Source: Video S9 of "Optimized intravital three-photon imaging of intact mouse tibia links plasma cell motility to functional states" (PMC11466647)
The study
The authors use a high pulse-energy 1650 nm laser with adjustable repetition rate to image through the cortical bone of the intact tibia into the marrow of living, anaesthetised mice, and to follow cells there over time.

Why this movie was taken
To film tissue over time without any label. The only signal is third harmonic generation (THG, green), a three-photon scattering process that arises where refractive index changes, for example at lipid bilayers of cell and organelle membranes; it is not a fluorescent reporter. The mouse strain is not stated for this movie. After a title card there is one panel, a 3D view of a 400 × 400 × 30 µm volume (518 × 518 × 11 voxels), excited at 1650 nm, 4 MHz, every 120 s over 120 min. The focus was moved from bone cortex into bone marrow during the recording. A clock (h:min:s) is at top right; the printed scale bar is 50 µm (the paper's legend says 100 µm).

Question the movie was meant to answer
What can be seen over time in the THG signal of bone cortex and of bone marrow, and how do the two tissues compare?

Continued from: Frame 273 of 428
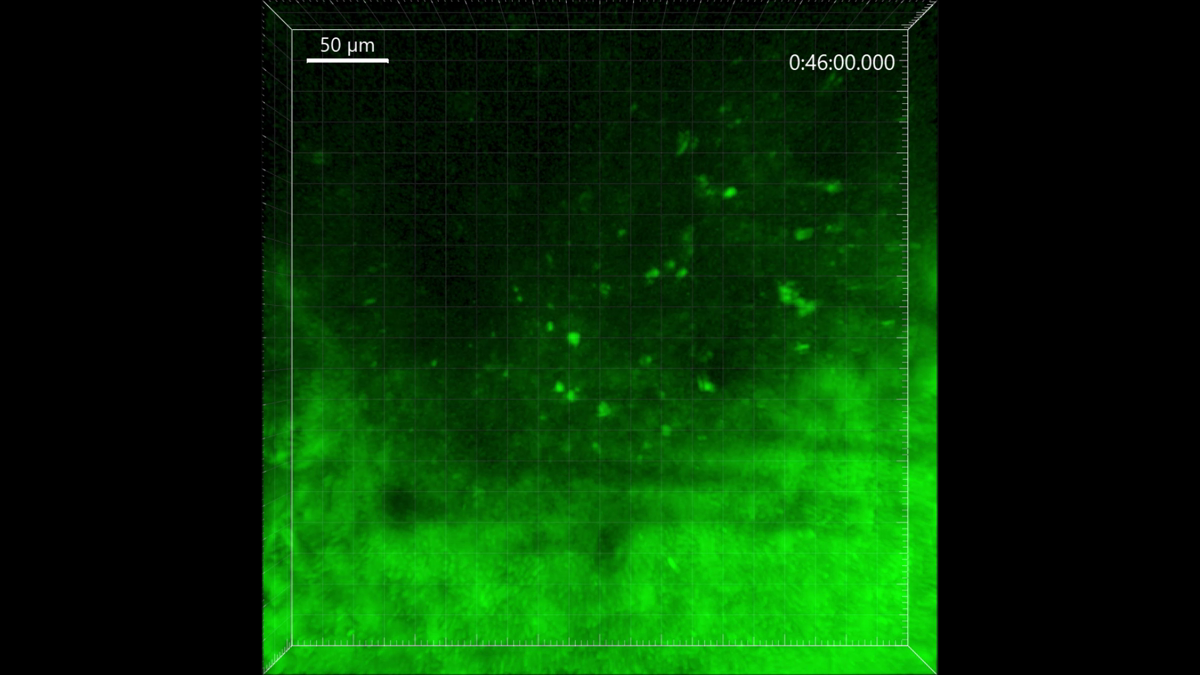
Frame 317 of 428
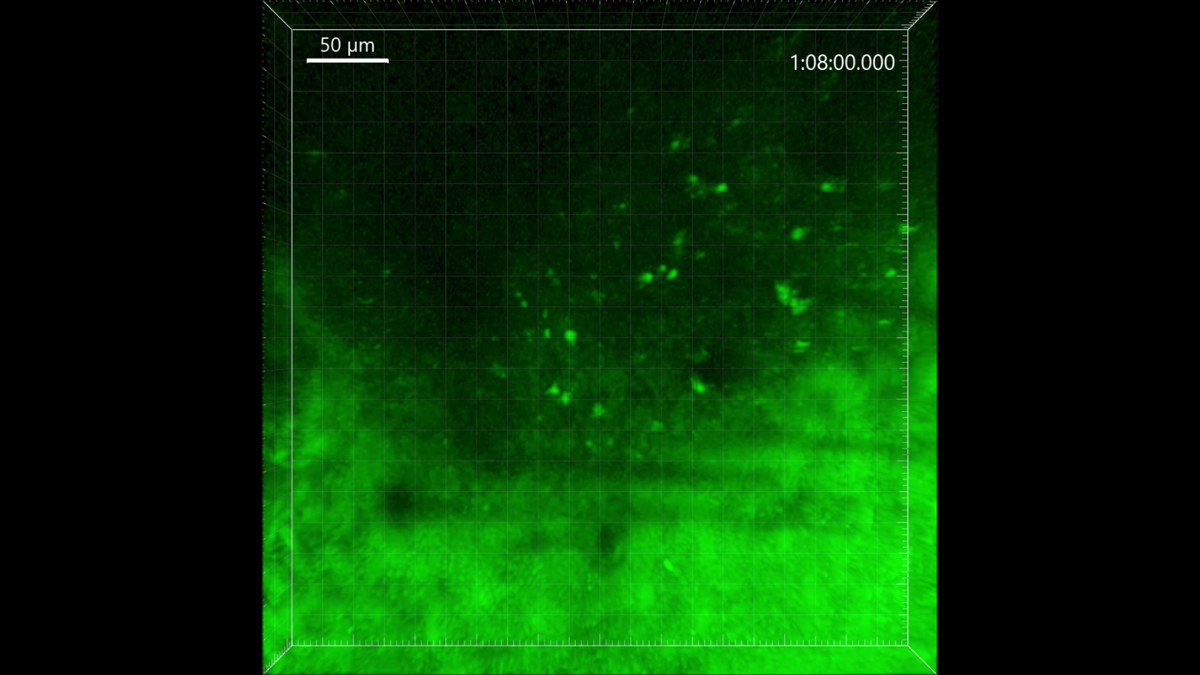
The marrow keeps most of its bright cells or deposits in place over these 22 minutes. The trio, the close pair, the large cluster and the body beside the dark patch hold their arrangement and creep about 3–5 µm in broadly the same direction. The probable spindle moves about 2 µm with them, but the canal and the bone texture shift by less than 1 µm, so the leg is steady and the motion is probably soft marrow deforming. The earlier convergence does not continue, which suggests passive, variable strain rather than directed migration.

The trio brightens again, the elongated body beside it returns, and the canal regains a sharper rim, while the endosteal matrix stays as far back as it was at 46 minutes. The volume therefore remains near its new depth, with only a small return of focus or of the soft tissue.

The dark patch persists with a bright body at its edge, as a sinusoid might, though this remains unproven. At the field's edge an elongated body visible from 1:02 takes a new place at each two-minute step, roughly 4–11 µm at a time, and doubles back, while a neighbouring body stays still. That probably is a crawling cell, at about 3–4 µm/min, although the field edge cuts off part of its path. A second bright body appears beside it by 1:08.

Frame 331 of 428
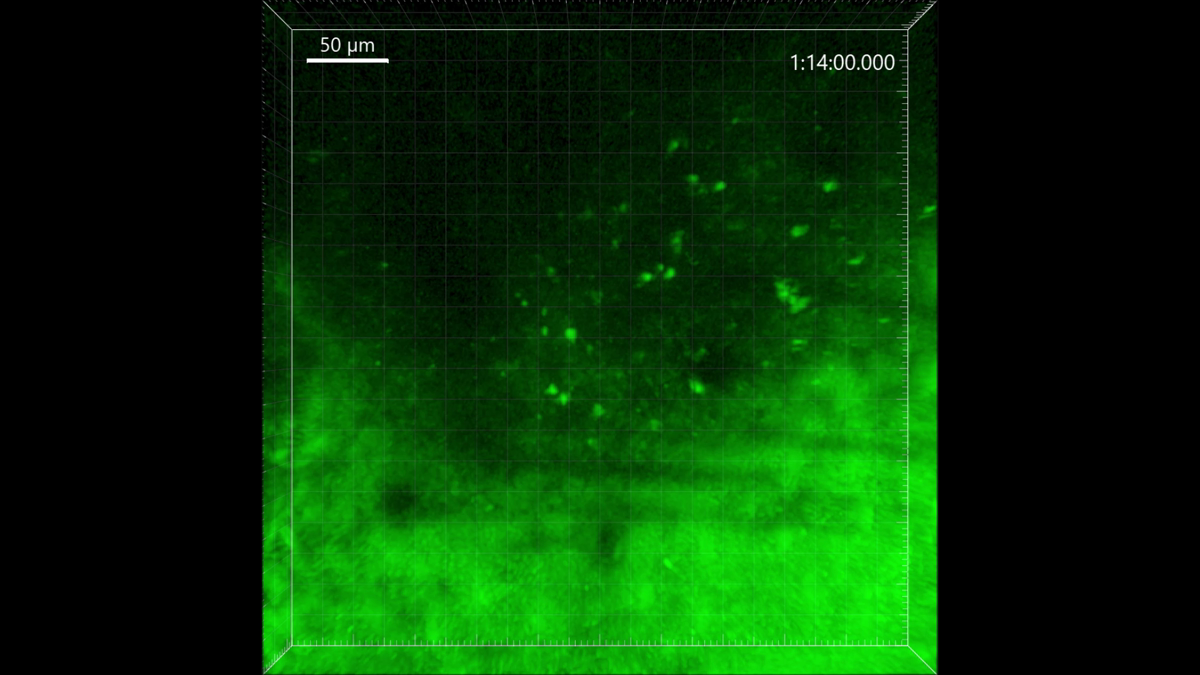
The marrow's probable crawler at the field's edge keeps going. The elongated body moves on at each two-minute step, covering about 15–17 µm in 6 minutes (roughly 2.5–3 µm/min) toward the outside of the field while staying elongated. The trio, the large cluster, the close pair and the cortical spindle shift only 1–2 µm, so neither leg drift nor marrow creep explains it. The speed fits a leukocyte, and the strong THG makes a granulocyte such as a neutrophil plausible, but THG names no cell type.

A second elongated body lies in a different place between the cluster and the edge at 1:10, 1:12 and 1:14. If it is one cell, it travels about 8–10 µm/min and turns, but separate cells passing through focus could give the same sequence. The other late body vanishes by 1:12.

Most bodies therefore stay put while a motile minority probably moves among them, perhaps along vessels not seen here.

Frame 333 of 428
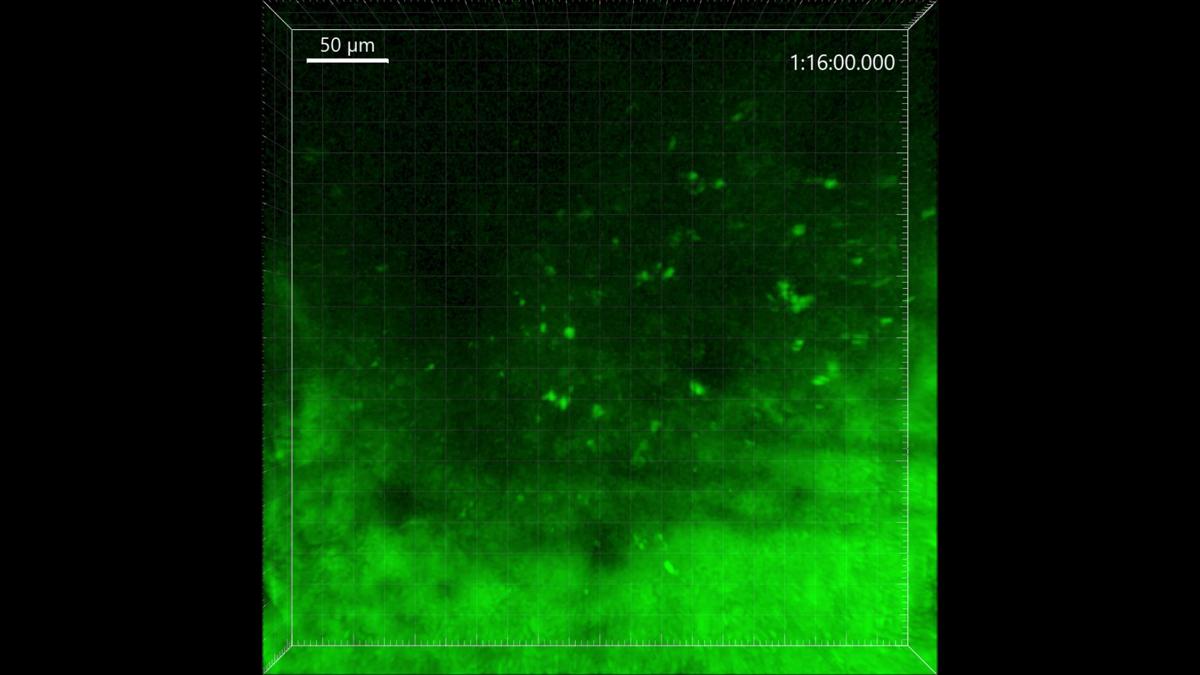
The volume has most likely stepped deeper again, so more marrow is sampled beneath the sloping bone wall. Bone cannot be resorbed in two minutes, yet the bright matrix retreats by roughly 30-40 µm in places along the endosteum, leaving a dimmer zone with fine bright specks, probably marrow cells or their granules. The probable vascular canal broadens into a diffuse dark area, as it might where it opens toward the marrow, and small bright points appear beside it. The probable lacuna stays within about 1-2 µm.

Two bodies about 10 µm long appear against the endosteum, and several fainter ones toward the field edge, while the trio dims. The pair, cluster and trio shift only about 2 µm, so new depths coming into view explain this better than a wave of arriving cells.

The elongated bodies near the edge show no clear further crawling: those still visible lie within about 2 µm of 1:14 positions. A pause is possible, but the focus change could have swapped cells, leaving the motile minority unconfirmed here.

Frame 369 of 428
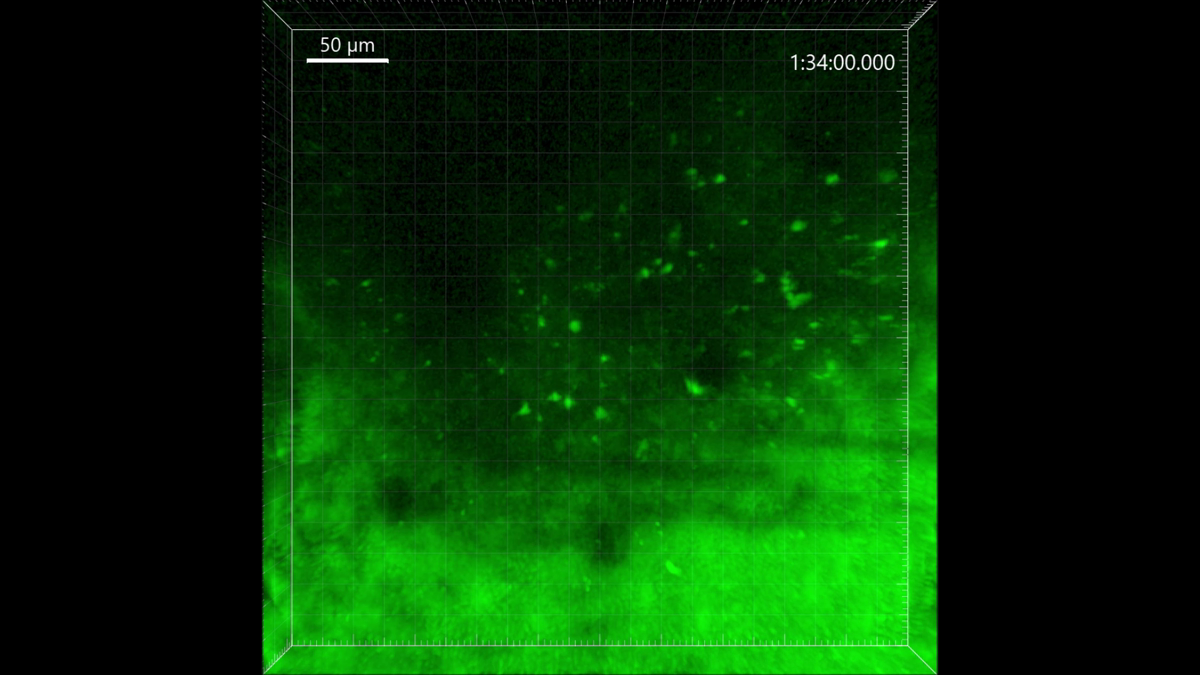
The marrow now gives clear evidence for a motile minority of cells among a largely stationary population. A bright body, faint at 1:20, lies beside the close pair by 1:22, moves about 25 µm toward the bone by 1:28, pauses, and by 1:34 has gone back about 20 µm, while the pair and the bone spindle shift only about 2 µm. It can be found at every two-minute step, so one cell moving in bursts of up to about 8 µm/min and reversing, as a leukocyte patrolling locally might, is more likely than separate cells crossing focus.

A second, elongated body creeps inward from the field's edge in successive steps, roughly 35 µm in 18 minutes (about 2 µm/min). It starts where the earlier edge crawler was last seen, so it is probably the same cell turned back. Its continuous path makes focus change a poor explanation and settles the doubt in my last note. Granulocytes are plausible, but THG cannot identify them.

The trio, the cluster and the dark patch keep their places. The endosteal matrix dims further until 1:20, then extends back by roughly 20–35 µm in places by 1:28, and the probable canal regains definition. Bone cannot grow that fast, so the focus probably crept deeper and partly returned.

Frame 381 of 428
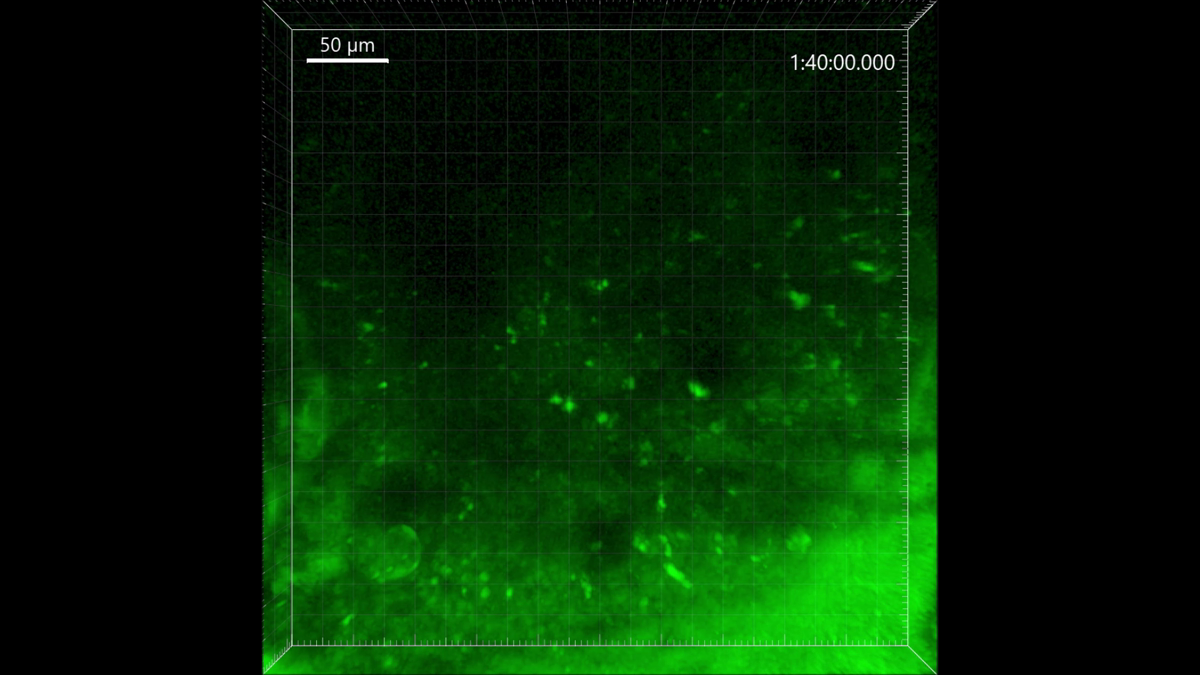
The volume has most likely stepped deeper twice, between 1:34 and 1:36 and between 1:38 and 1:40, exposing marrow beneath the sloping bone. The matrix retreats by tens of micrometres at each step, far too fast for resorption, while the close pair, the cluster and the body beside the dark patch shift only a few micrometres.

Many compact bodies now line the uncovered zone, so strong scatterers probably populate the marrow close to the endosteum too. A round structure about 33 µm across, with a thin rim and speckled interior, shows as an arc at 1:36 and fully at 1:40. It could be an adipocyte or a megakaryocyte.

The spindle I called a probable osteocyte lacuna stays bright as matrix disappears around it, so it may instead be an endosteal or marrow cell.

The elongated body near the field's edge may have moved about 16 µm by 1:38, then turned in place, but its path is unclear at 1:36.

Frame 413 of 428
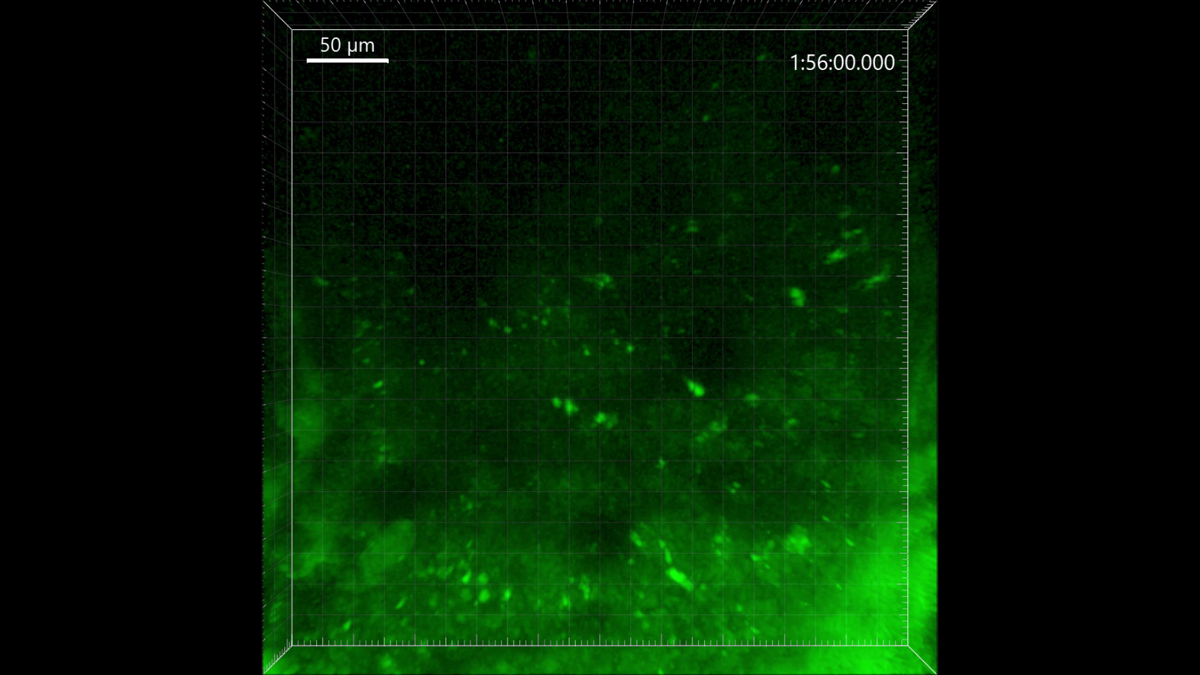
The marrow shows its clearest crawling cell so far. A bright elongated body appears beside the dark gap next to the large round structure by 1:48 and moves on at every two-minute step, first toward the bone side, then, near a pair of stationary compact bodies, turning sharply. It covers about 60 µm in 8 minutes (7–8 µm/min), while that pair shifts only about 3 µm, so drift cannot explain it. A leukocyte fits this speed and steering, though THG names no type.

Most other bright bodies keep their places. From 1:40 to 1:52 the bone edge hardly moves, and the close pair, the cluster and the body beside the dark patch shift only about 1–2 µm. A thin body nearly 20 µm long appears between the cluster and the bone at 1:42 and is gone by 1:48, without a traceable path. Near the field's edge a new elongated body is bright from 1:48 and moves about 8 µm before pausing.

Between 1:52 and 1:54 the matrix retreats again, most likely through another step deeper. The large round structure fades, then returns as a speckled oval filled with signal. That weakens the adipocyte reading, since a single lipid droplet should look dark inside, and makes a megakaryocyte more plausible, though unproven. The spindle persists with still less bone around it, further weakening my lacuna interpretation.

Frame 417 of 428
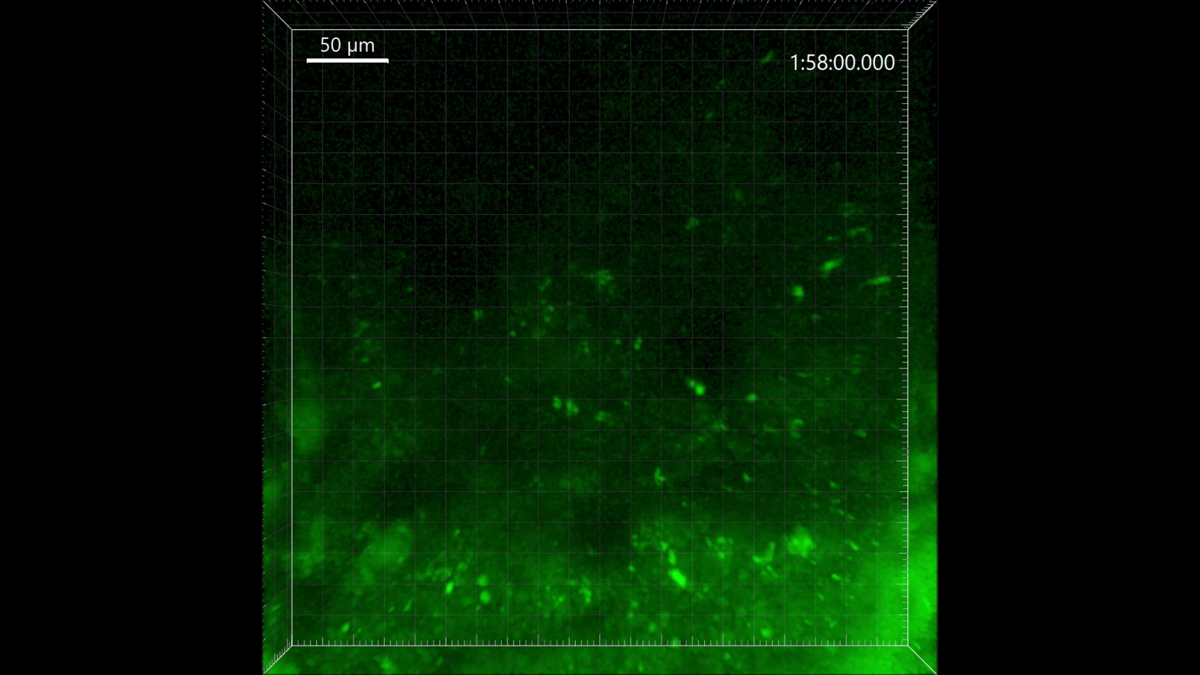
The crawling marrow cell keeps moving even as the focus probably steps deeper again. The body that turned beside the stationary pair advances another 12 µm in these two minutes, about 6 µm/min along its new heading, and stays bright, while that pair shifts under 2 µm. The path through successive depths supports one motile cell rather than a chance sequence of sections.

Much of the other change is a new slice of marrow. Bone matrix dims and its edge draws back, too fast for resorption, while fine bright specks appear in front of it. The close pair and the body beside the dark patch stay within about 2 µm, although the pair's neighbour fades.

One elongated body near the field's edge moves about 7–8 µm, or 4 µm/min, toward the compact body beside it, and its partner changes tilt with little displacement. The compact body shrinks and shifts only 2–3 µm. Crawling and turning leukocytes fit, but a sloping cell cut at another depth could look the same.

The large oval keeps its speckled interior, which again favours a megakaryocyte over an adipocyte. The dark patch looks wider and clearer, compatible with a sinusoid, still unproven. The spindle shortens in place, probably because less of it lies in the volume.

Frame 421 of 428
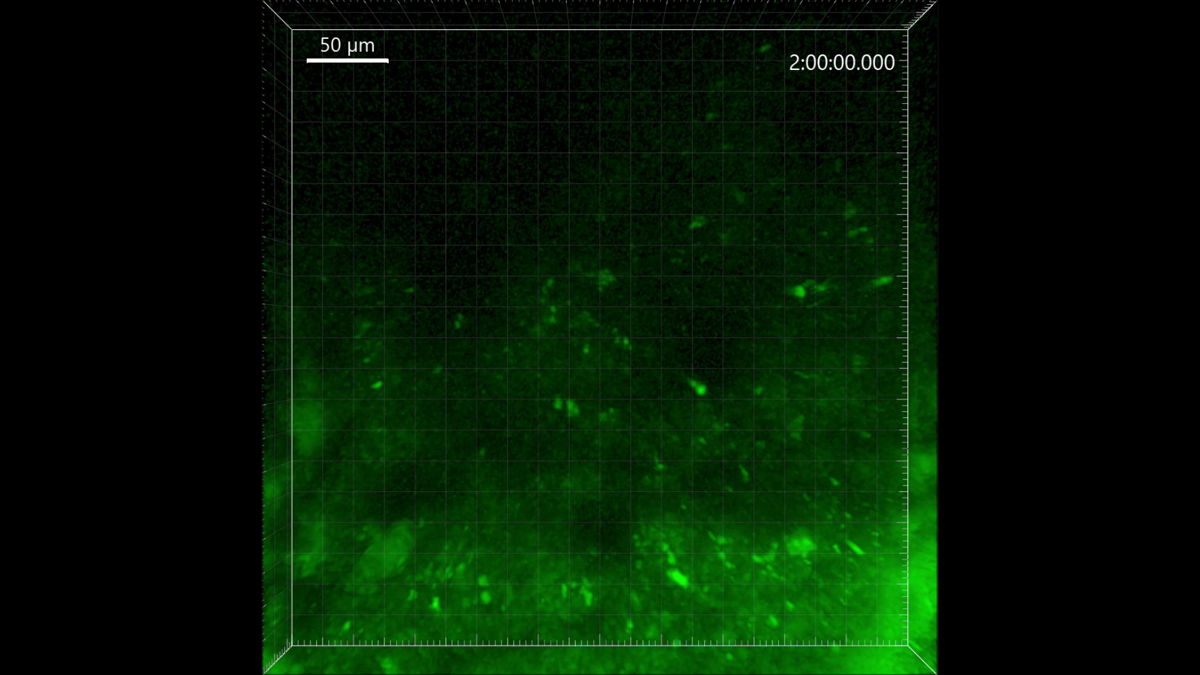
The marrow ends the two hours as a mixed population, with most strong scatterers staying put and a minority changing within minutes. The clearest mover, the cell that turned beside the stationary pair of compact bodies, advances another 13 µm, between 6 and 7 µm/min on the same heading. The close pair, the body beside the dark patch, the large oval and the bright spindle keep their places to within about 1–2 µm, and the bone edge hardly retreats, so a large focus step is unlikely.

Near the field's edge, the elongated body that seemed to be crawling leaves its place, and thin streaks appear against the compact body, about 15 µm away. If this is one cell, it moved at 7–8 µm/min, within the range known for leukocytes, and met or passed a stationary neighbour. The compact body extending processes, or the crawler leaving the volume, would look similar.

Closer to bone, a small speck becomes a rod about 12 µm long in place, and several others fade or shift. Probably these are cells changing shape or moving through depth, but two-minute sampling cannot link the faint ones securely. Bone shows no comparable independent movement, although the deepening focus left little cortex to compare.

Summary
The tibia's mineralised wall encloses soft marrow where blood cells form, mature and leave through vessels. At 0:00 the cortex gives nearly continuous THG, probably unresolved lacunae and canaliculi plus a matrix background, while most marrow cells scatter weakly among scattered bright bodies about 6–12 µm across. These are probably granule-rich, endoplasmic-reticulum-rich or lipid-rich cells. From 0:00 to 0:44 the marrow shifts within minutes, then creeps slowly against nearly still bone, probably by passive deformation; faint spots near the endosteum may already crawl, but this is unproven. The volume steps deeper at 0:46, 1:16, 1:36, 1:40, 1:54 and 1:58, each time with bone edge retreating far too fast for resorption. From about 1:02 a motile minority becomes traceable: an elongated body at the field's edge crawls outward and then back in at 2–4 µm/min, a body beside the close pair moves toward bone and reverses between 1:22 and 1:34, and from 1:48 a bright body crawls about 85 µm in 12 minutes, turning once. By 2:00 many bright bodies fill the region that bone had occupied.

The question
The movie answers this partly. The contrast between tissues is clear: cortex is bright and dense, and its texture moves less than about 2 µm between focus steps (frames 121–369), whereas marrow is dark with discrete bright bodies, most stationary and a few moving or changing shape (frames 331, 369, 413, 417, 421). The best crawling evidence is the body followed at every step from 1:48 to 2:00 at about 7 µm/min beside a pair that moves only 3–4 µm; the bodies followed from 1:16 to 1:34 support it. Cell identity remains open, since THG names no cell type, and osteocytes were never securely resolved: the supposed lacuna outlasted the surrounding matrix. Focus steps (frames 273, 333, 373, 381, 409, 417) and two-minute sampling limit tracking, and little cortex remains for comparison at 2:00. Since deeper views show more marrow, the later crawlers do not prove that motility rose with time.

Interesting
1. A dark patch beside the endosteum, about 15 µm wide at first, persists through the depth changes with a bright body at its edge for the whole two hours. It could be a sinusoid with a resident perivascular macrophage, plasma cell or granulocyte. Confidence is low to moderate. Intravenous dextran plus macrophage, plasma cell and neutrophil reporters would test it.

2. A round structure over 30 µm across appears by 1:40 and later looks like an oval filled with speckled signal. It could be a megakaryocyte, its membranes and granules scattering; an adipocyte or a remnant of bone is less likely. Confidence is low. CD41 labelling with a lipid dye would distinguish them.

3. Strong scatterers fall into two behaviours, stationary for up to two hours or crawling at 2–8 µm/min with turns. They could be different types, for example resident plasma cells or macrophages against granulocytes, or one type that alternates between stopping and moving. Confidence is moderate for the two behaviours, low for the cause. Neutrophil and plasma cell reporters imaged with THG every 30 s at fixed depth would test it.

